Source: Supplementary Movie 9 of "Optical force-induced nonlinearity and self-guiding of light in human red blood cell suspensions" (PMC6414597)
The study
The authors suspend human red blood cells from donors in isotonic, hypotonic or hypertonic buffer, send laser beams through the suspensions, and test how the light and the cells act on each other. Under a microscope they film cells exposed to a focused laser.

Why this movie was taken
It is one of a set of short movies comparing laser wavelength, power, objective and buffer. Here the cells are in hypertonic buffer (14.0 mg/mL NaCl against 8.2 in isotonic), in which red cells are known to shrink. The laser is 532 nm, 50 mW. Movies 9 and 10 are listed together as NA 0.65 and 1.3; by that order this one is NA 0.65 (40x objective), but no label in the frames confirms it. Single greyscale panel from a CCD camera, no fluorescent marker. The dashed green circle is drawn on and marks the beam position. No clock or scale bar; frame interval and the moment the laser is switched on are not given.

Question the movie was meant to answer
How, if at all, do the cells in the observed plane move when the beam is applied, near the circle and farther away?

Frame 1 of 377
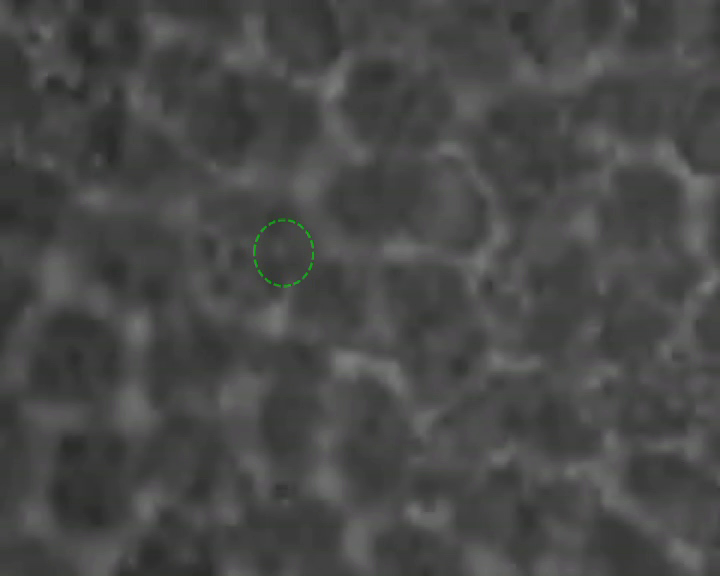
Human red blood cells lie crowded and partly overlapping in salty buffer, each essentially a membrane bag of concentrated haemoglobin with no nucleus or motility machinery, so any travel must come from outside forces: Brownian motion, settling, flow or light. A spectrin network under the membrane gives the cell its elastic shape, while aquaporins let water follow osmotic gradients quickly. At 14.0 mg/mL NaCl, water should already have left these cells, concentrating the haemoglobin, raising its refractive index and stiffening the cell by making its interior more viscous.

The experiment probes two consequences of that haemoglobin. Its higher index than the buffer lets a focused beam pull cells toward bright light and push them along the beam; its strong absorption near 532 nm also means heating, which could drive fluid flow or damage membranes.

For now the layer looks undisturbed. Cells appear as dark, rounded to oval bodies separated by brighter seams of buffer, with no clustering or clearing around the beam position, where cell outlines are indistinct. Mottled interiors and irregular edges could reflect shrinkage or crenation, but blur and overlapping cells prevent a firm call. One frame cannot show motion or whether the laser is on.

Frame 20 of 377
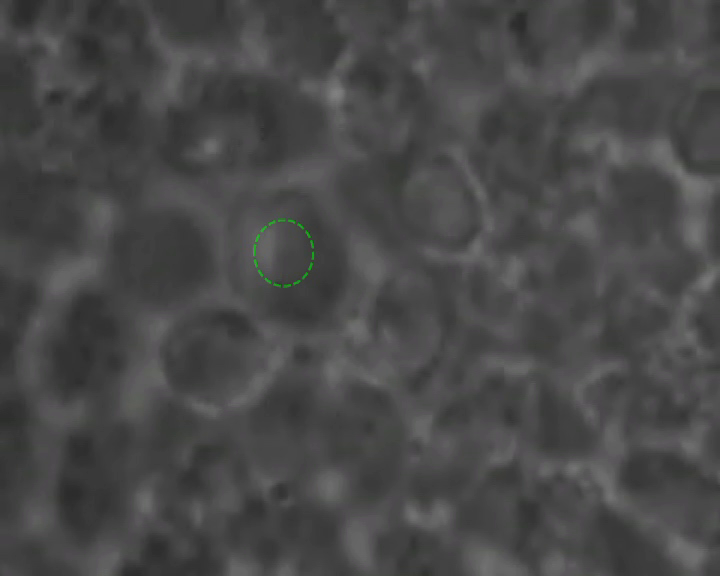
The red cells around the beam have begun to rearrange, while those farther away stay nearly in place, so a local force is now acting. The layer is still through frame 10, changes by frame 11 only within about two cell diameters of the beam, and is clearly reorganised by frame 15, suggesting the laser came on shortly before frame 11. A large rounded cell now occupies the beam position, where outlines had been indistinct, and its neighbours have become separate, well-defined discs. Toward the far side of the field, cells and buffer seams keep their pattern, arguing against stage drift or refocusing of the whole field.

Optical gradient force probably draws the haemoglobin-rich cell toward the focus, and its arrival displaces crowded neighbours. Some cells may also have moved up or down into the observed plane, since sharp outlines appear without a traceable sideways path. Flow driven by haemoglobin heating could contribute. No cell has visibly burst.

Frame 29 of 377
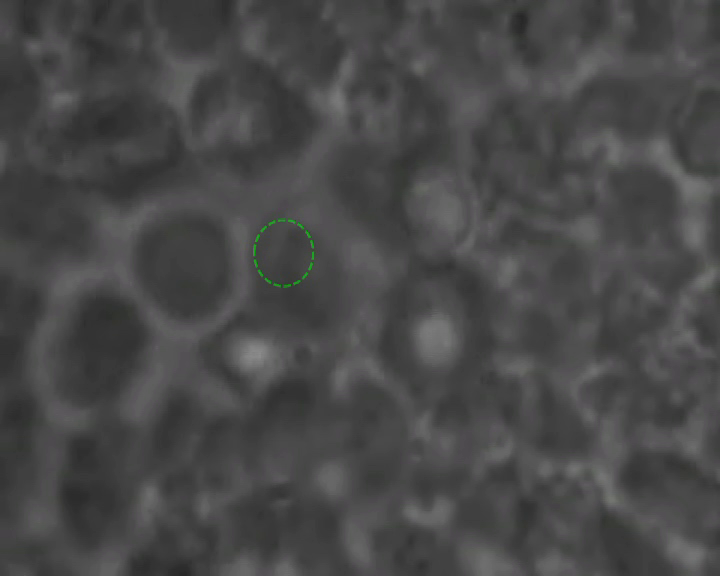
The red cells near the beam keep rearranging, and the cell at the focus is not being held in the observed plane. Its outline fades to a faint shadow, probably because it is shifting along the beam axis or being covered by another cell. This weakens my earlier idea of simple capture at the focus.

On one side, a neighbour moves a fraction of a cell width toward the beam and gains a crisp rim, and the cell behind it broadens from a narrow oval to a rounder disc. A third slides inward while its visible body narrows and its centre brightens. Across the beam, two more cells gain bright centres almost in place, one of them shifting slightly outward, so depth changes surround the beam but inward movement does not. Bright centres probably reflect axial displacement or tilting of cells that act as small lenses, not haemoglobin loss.

Cells beyond the marked spot are moving. Light spreading above and below the focus, buffer flow, or crowded cells pushing one another could all reach them. The far side remains nearly still.

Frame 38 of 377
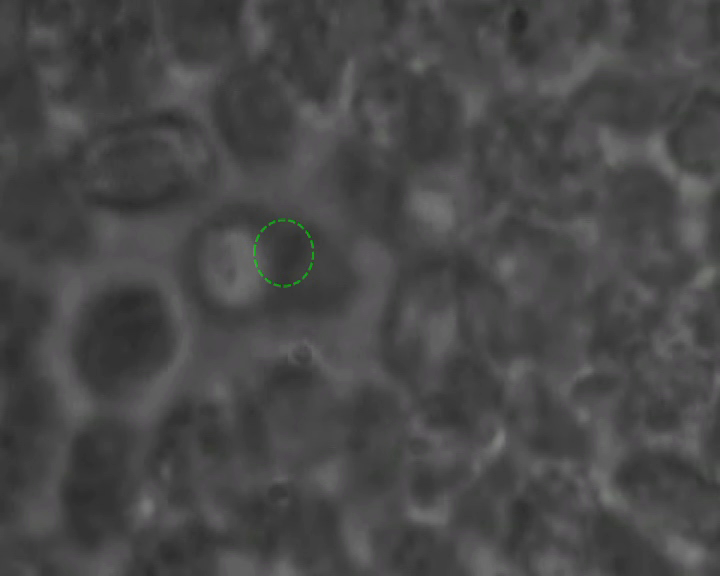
Red cells on one side are now moving toward the beam one after another, and they appear to change depth as they arrive. The nearest neighbour travels inward to the edge of the beam, its even, dark body first gaining a fine rim and then a bright centre within a dark surround. That ordered contrast reversal fits a haemoglobin-filled lens passing through the focal plane, favouring axial displacement over tilting, though some reorientation remains possible. The cell behind it follows inward, as does the elongated cell diagonally beyond.

The inner cell with the bright centre fades from view by frame 34, the first seen to move inward and then vanish, leaving open buffer, while a darker, blurred body builds up at the beam. Across the beam, one bright-centred cell loses its spot to a broad, streaked body without approaching, and its neighbour's spot stays bright. Cells on both sides are therefore probably leaving the plane, whether or not they travel inward.

Inward motion more than a cell diameter away could reflect light spreading outside the focus or buffer flow. A fixed dark speck beside the beam is probably dirt in the optics and tells nothing about flow. Distant cells remain nearly still.

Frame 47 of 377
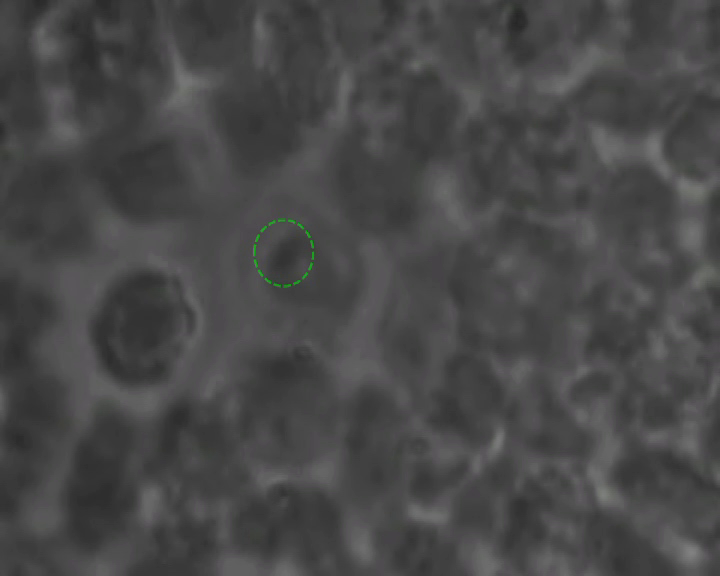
The beam is drawing in red cells and carrying them out of the observed plane. The bright-centred cell beside the focus slides into it by frame 43, fading as it goes, and by frame 47 only a compact dark spot and a broad, faint shadow remain there. This probably reflects light pushing cells along the beam, with the dark spot perhaps being defocused cells stacked along it. Bursting could also make a cell fade, but the gradual loss of contrast during travel favours axial displacement.

The next cell in line moves a fraction of its width inward, and its blurred dark disc gains a sharp, uneven rim, repeating the early steps of its predecessor. The oval cell diagonally beyond instead loses its crisp outline. Across the beam, the two cells that had brightened fade with little inward travel, one to a dim patch and the other to a weakening bright streak, so leaving the plane does not require reaching the focus. Below the beam, a cell body rounds up. A push along the light or circulating buffer could produce such departures on several sides. Distant cells remain nearly still.

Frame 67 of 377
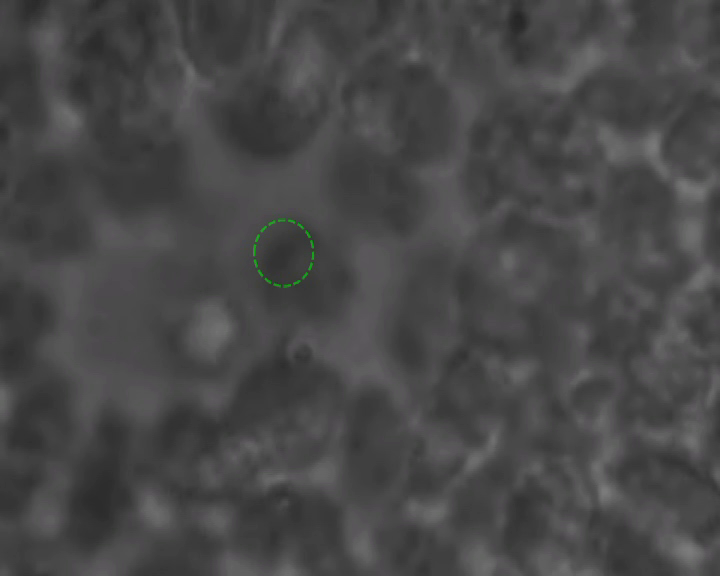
Another red cell is now following the route of the last, drawn toward the beam while leaving the observed plane. It creeps at first, then speeds up after frame 54: its dark disc becomes a notched ring, then a compact bright centre by frame 62, fading at frame 67 about half a cell diameter nearer the beam. The repeated sequence strengthens the case for axial displacement, although tilting could shape the lobed stage.

The cell changes depth while still about one cell diameter from the beam centre, so the force acts beyond the marked spot. A focused beam widens above and below its focus, so light could still draw and push the cell there; in other red-cell suspensions gradient and forward-scattering forces are held to dominate, with heating minor (PMC9391334). Buffer flow, driven by haemoglobin heating or dragged along by departing cells, remains possible.

Departing cells leave a widening pool of buffer, so local loss outpaces replacement. The dark accumulation at the beam broadens and blurs. The cell below mottles and the one above brightens on its outer side, while distant cells stay nearly still.

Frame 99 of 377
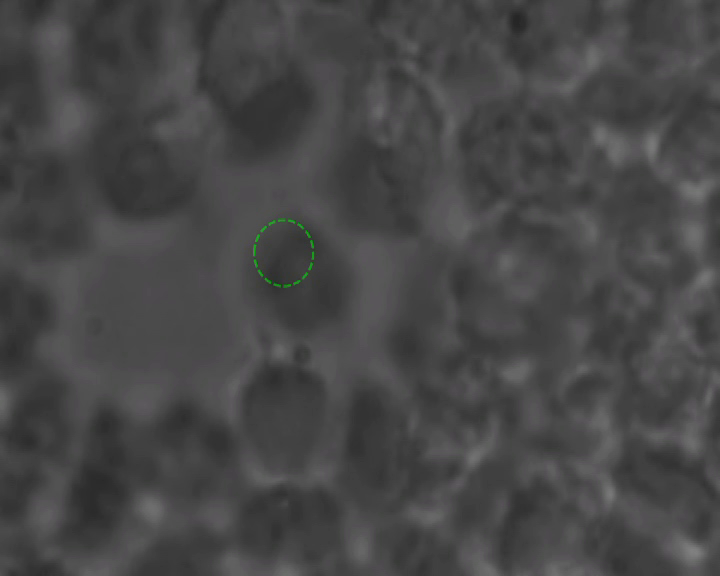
The disturbance around the beam is now reshaping red cells below and above it as well as those already displaced on either side. The bright-centred cell vanishes by frame 72 without being seen to enter the focus, supporting its departure from the observed plane, though rapid lysis cannot be excluded. Its buffer pool stays open, so that route has run short of cells.

Below the beam, an overlapping, mottled group resolves into a broad body with nested outlines by frame 83, then a compact, evenly dark barrel by frame 99. Overlapping cells probably separated in depth, or one cell tilted; osmotic shrinkage is unlikely because neighbours do not shrink. Its near edge hardly advances toward the beam.

From about frame 88, a cell at the pool's upper edge emerges as a distinct disc and edges inward, while the pair above the beam realigns. The shadow at the focus becomes a broader, off-centre body, probably collected cells outside the plane. Far cells remain nearly still, so the disturbance is still local.

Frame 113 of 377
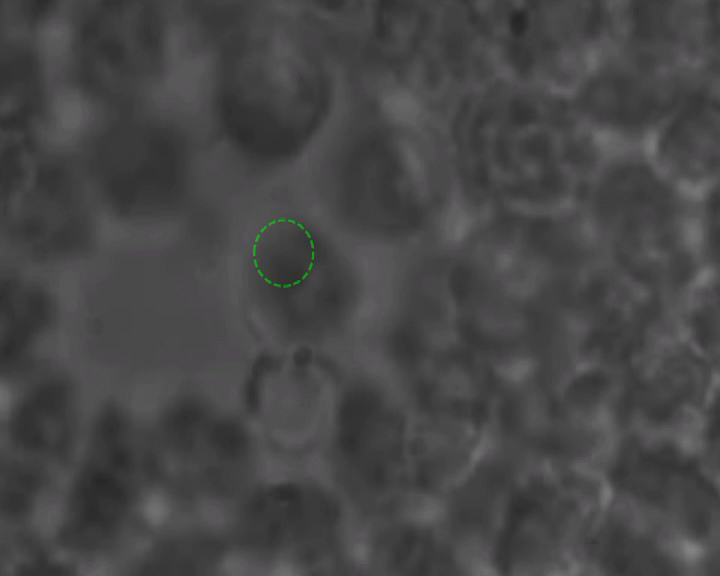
The red cell below the beam now repeats the sequence of the cells that left from beside it, so cells from a different side are also being drawn inward while changing depth. Its dark barrel gains a bright rim and tapers by frame 108, then becomes a pale-centred body with a notched dark rim by frame 113. Its far edge moves inward more than its near edge. Repetition from a second direction favours a force or flow converging on the beam rather than a one-sided current; whether light alone or moving buffer carries the cell is not shown, and tilting could contribute to the tapering.

Above the beam, overlapping cells resolve into smoother, rounded outlines with little net approach, suggesting vertical separation or reorientation. The cell at the pool's upper edge blurs without advancing, so its earlier inward shift was not sustained. The body at the focus stays off-centre and blurred. Beyond the beam's near neighbours, one mottled cell develops concentric rings, probably a small depth change, hinting that the disturbance is spreading; most distant cells hardly move.

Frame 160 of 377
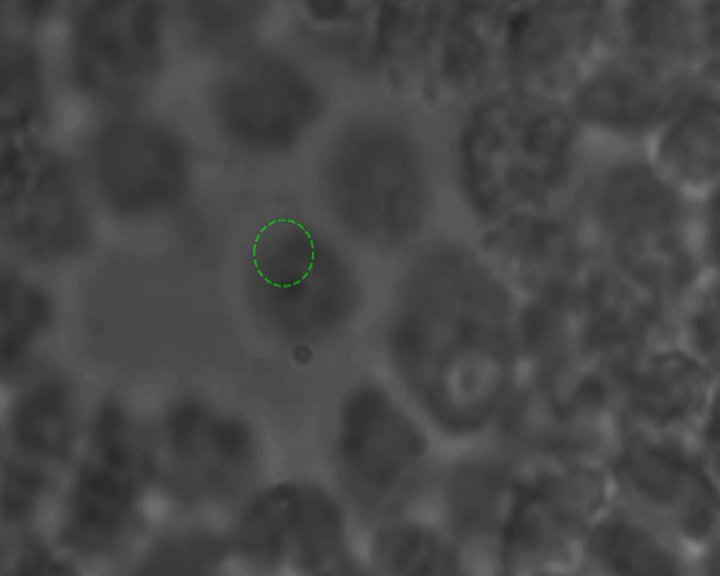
The red cell below the beam has now left the observed plane, and the disturbance has reached deeper into the crowded cells across the beam. The cell's notched ring condenses into a bright centre by frame 121, roughly one cell diameter from the beam centre. The fading bright spot then slides sideways, toward the crowded side and no nearer the beam, and is gone by frame 137. Its inward run therefore ended before the focus while its depth change went on, so axial displacement does not depend on capture at the centre. A push from spread light or a local flow could both do this, and lysis remains possible.

Diagonally beyond, mottled, overlapping cells loosen into a broad oval, probably more than one cell. Its bright centre strengthens until about frame 150, then weakens into a small ring, with little inward travel so far. The ring-patterned cell farther out gains a compact, dark-edged outline, while the pair above the beam becomes rounder and more separate.

Buffer now nearly surrounds the blurred body at the focus, which has not grown noticeably, so departing cells need not all be joining it. The outermost cells remain nearly still, so the field itself has not drifted.

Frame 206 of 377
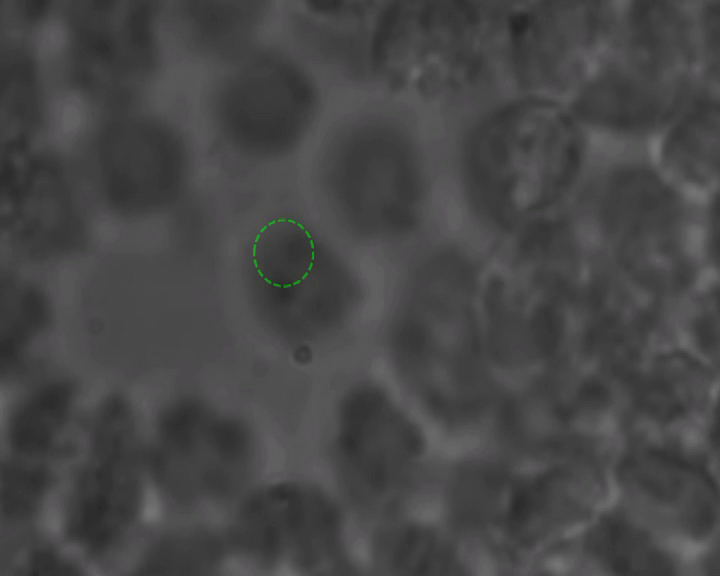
The red cells beyond the cleared zone are still rearranging, but none completes the inward run seen earlier. In the broad oval group diagonally beyond the beam, the small bright ring fades by about frame 169 without travelling inward. A pale seam then opens from about frame 178, setting a narrow blurred body on the beam side apart from a cup-shaped outline behind it. This supports overlapping cells separating in depth. One may have left the plane in place, though tilting could also erase the ring.

Farther out, the ring-patterned cell gains a sharp far rim and a brighter, irregular centre but stays put, so depth change or reorientation again precedes any approach.

The body at the focus persists, slightly more angular, and the buffer pool stays open. In open buffer above the beam, a small free speck comes into view and moves about a quarter of a cell diameter toward the beam between frames 188 and 206. Something therefore still acts inward there, perhaps buffer flow, although chance drift is possible over so short a path. Recruitment has probably slowed because nearby mobile cells are depleted; crowding, adhesion to glass or weakening force with distance could also hold cells back.

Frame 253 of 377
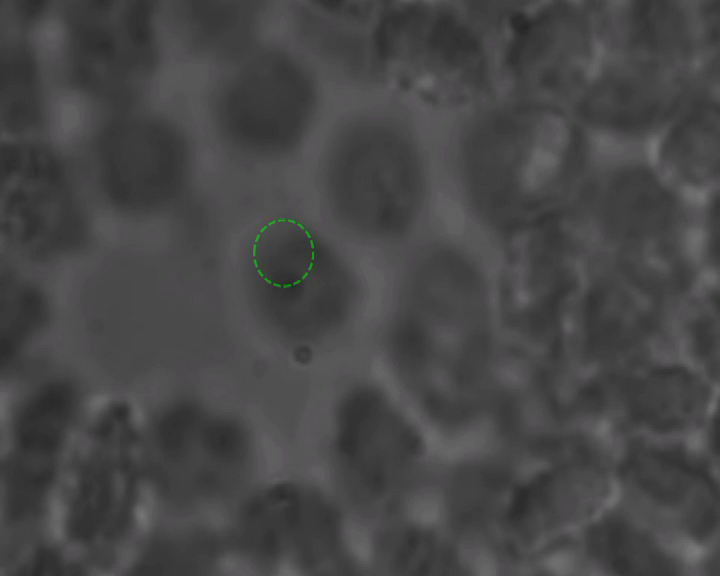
The slow rearrangement has now spread to red cells at the edge of the crowded layer, but it mostly changes their depth or tilt rather than carrying them to the beam. The ring-patterned cell's patchy centre merges into a bright bar by about frame 229, then dims as its rim blurs by frame 253, with almost no inward travel. It is probably still passing through focus, though a tilting disc could also produce a bar. Next to it, the cup-shaped outline gives way to a narrow, upright body, consistent with overlapping cells sliding past one another.

On the opposite side, beyond the pool, a blurred elongated cell gains a crisp, bright-edged, scalloped rim in place. The body at the focus and many other cells keep their appearance, so refocusing of the whole field is unlikely.

The small free speck continues inward, making about 0.7 cell diameter in all between frames 188 and 225, then fades about three quarters of a cell diameter from the beam centre. So steady a path suggests buffer creeping toward the beam, though light acting on the speck itself is possible and the cause of any flow is not shown. Settling or relaxation of the crowd could move the outer cells. The pool stays open, so nearby recruitment remains stalled.

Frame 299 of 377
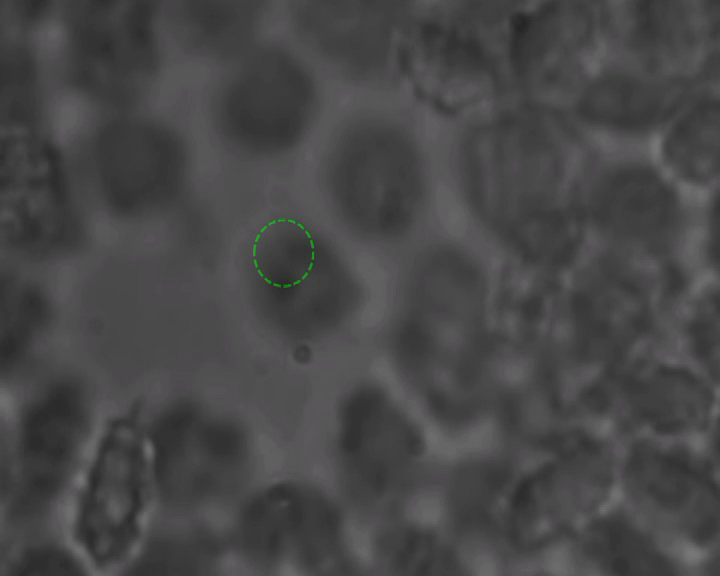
Red cells around the rim of the cleared zone keep shifting in depth or tilt, and recruitment to the beam remains stalled. Across the pool, the elongated scalloped cell narrows as its rim sharpens, and a fine spike stands out at its beam-facing tip from about frame 276. This fits a crenated cell, as expected in hypertonic buffer, coming into focus or turning edge-on. The spike is probably a membrane spicule becoming visible, though new outgrowth cannot be excluded; fresh osmotic shrinkage is unlikely because its blurred neighbours keep their size.

The ring-patterned cell's bright bar disappears by about frame 276, leaving faint stripes, still without inward travel. Farther above the beam, another cell gains a jagged rim and shifts slightly sideways, uncovering a blurred neighbour, so crowded cells are separating rather than converging. A weak residual flow or optical push may contribute, but settling or relaxation could suffice. The body at the focus hardly changes.

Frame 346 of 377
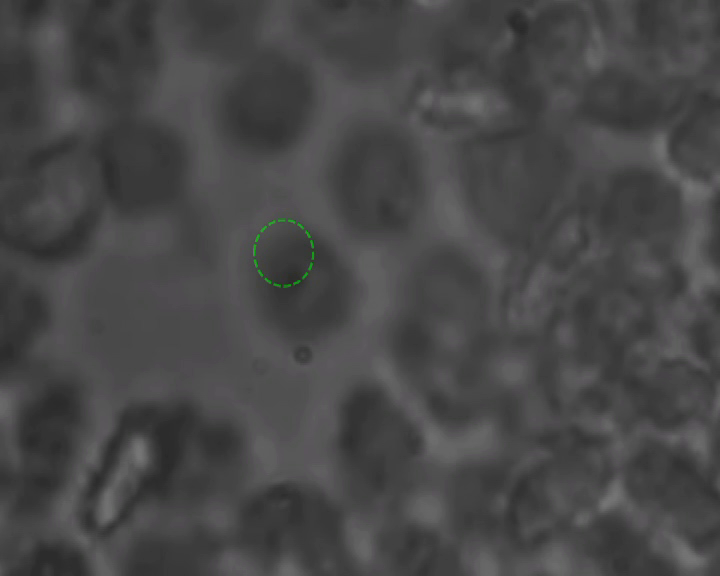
Red cells at the rim of the cleared zone are inching toward the beam again while changing depth, so the disturbance outlasts the loss of nearby cells. Across the pool, the scalloped cell swings its long axis toward the beam and its far end draws inward. Its spike and bright outer edge fade by about frame 323, and a bright bar strengthens within a thick dark border. That echoes the rim-then-bright-centre sequence of the recruited cells, and the scallops fading with focus argue against the spike being new outgrowth.

At the edge of the field, a mottled cell only partly in view becomes a pale-centred disc around frame 323 and advances until it abuts its neighbour; more of it also enters view, so its apparent broadening need not be a shape change. Above the beam, the jagged cell condenses to a bright bar in place.

Inward shifts from separate sites favour a weak, continuing pull or buffer flow toward the beam over settling alone, though tilting and crowding could contribute. None has reached the focus, whose body barely changes.

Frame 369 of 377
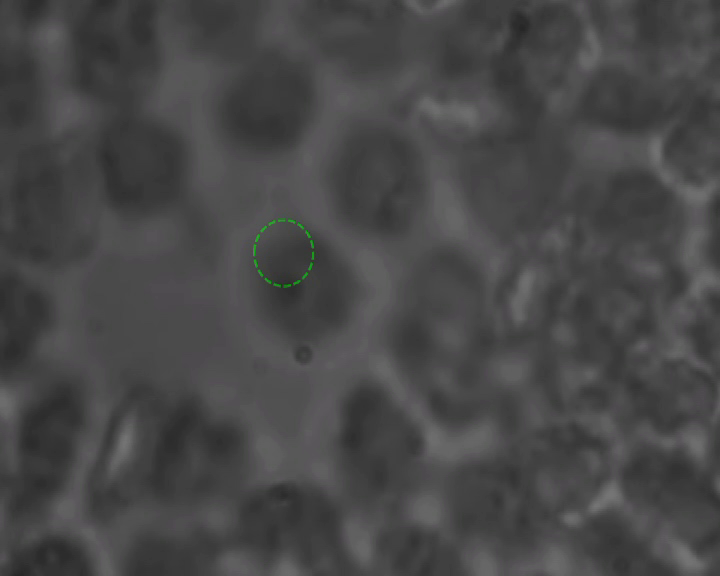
Red cells around the cleared zone are now leaving the observed plane well short of the beam, so vertical displacement or tilting outweighs inward travel at this distance. Across the pool, the scalloped cell shifts inward by only a fraction of its length. Its bright bar narrows from about frame 357 and dims by frame 369 as its dark border weakens. This completes the rim, bright-centre, fading order of the recruited cells without their final run. Its long axis also turns slightly away from the beam, so the earlier swing was not sustained alignment and tilting remains possible.

At the edge of the field, the pale-centred disc fades almost in place to a faint shadow, while the jagged cell's bar shrinks. On the crowded side, a narrow body briefly gains a compact bright bar that then softens.

Dispersed depth changes like these fit a weak push or flow that still reaches the rim, although settling could contribute; the frames do not separate these. Neighbouring cells keep their contrast, arguing against refocusing. The body at the focus barely changes.

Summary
Red cells have no motility machinery, so forces on these haemoglobin-filled bags must come from light, fluid, gravity or neighbours. In hypertonic buffer, water loss should have concentrated the haemoglobin, strengthening refraction and stiffening the cells. The crowded layer was still through frame 10, changed near the beam at frame 11 and was reorganised by frame 15, the probable laser onset. Cells then left the observed plane on several sides. An inner cell moved inward and vanished after frame 34; a second reached the focus by frame 43; a third vanished by frame 72 and one from below by frame 137, both short of the focus. Each passed from a rim or notched ring to a bright centre, then faded, probably as a lens-like cell changed depth. Two cells across the beam brightened and faded between about frames 24 and 57 with little inward travel. A buffer pool remained. From frame 160, more distant cells mostly changed depth or tilt, with small inward shifts around frame 346. The off-centre body at the focus persisted. The authors list the movie as cells clearing from the plane by strong scattering force at 532 nm, and in other red-cell suspensions gradient and forward-scattering forces are held to dominate, with heating minor (PMC9391334). The frames fit that account but do not exclude flow.

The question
The movie answers this partly. Near the circle, cells moved inward while changing depth, shown by frames 20 to 34, 29 to 47, 47 to 72 and 99 to 122. Only one was seen entering the focus; the last slid sideways before vanishing. Others changed depth almost in place, so leaving the plane is the commoner response and travel to the focus the rarer one. Farther away, response was weaker, later and uneven: cells beyond the cleared zone changed focus with little travel (frames 160 to 369), and the outermost hardly moved, which argues against field drift. The dark speck beside the beam does not, because it recurs with others in the same arrangement in Movie 7 and is probably dirt in the optics. The file holds about 80 separate stills, each repeated four or five frames, so events are timed no better than that and rapid lysis could be missed. Without a clock, scale, depth view or unlit control, the movie cannot give speeds, vertical direction or the driving force. Cells look about 2.3 times larger than in Movies 8 and 10, and similar to Movie 7 (NA 1.3), so this recording was probably made with the 100x, NA 1.3 objective, and the listed order of Movies 9 and 10 may be swapped.

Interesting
First, departure was wider than inward travel: cells left on both sides, but the pool stayed open mainly on one side and below. Adhesion, crowding or uneven force could explain this; I am confident of the asymmetry, not its cause. In Movie 7 (960 nm, 100 mW) cells also gather at the beam, although haemoglobin absorbs far less there, and several stay recognisable in the plane. So strong haemoglobin heating need not be required for gathering, while clearing may depend more on wavelength. Matched powers with local temperature measurement would test this.

Second, one small free speck crept about 0.7 cell diameter toward the beam between frames 188 and 225, when cells there hardly moved. This hints at buffer flow, with moderate confidence because it is one speck and light may act on it. Added tracer beads, imaged at several depths, could show any flow and its direction.

Third, one distant cell showed scallops and a spike (frames 253 to 299) that faded as its focus changed. Existing crenation is likelier than new spicule growth, with moderate confidence; spiculated cells are present from the first frame in the sparser hypertonic Movie 4. Membrane-labelled z-stacks before and during illumination, in isotonic and hypertonic buffer, could test this.

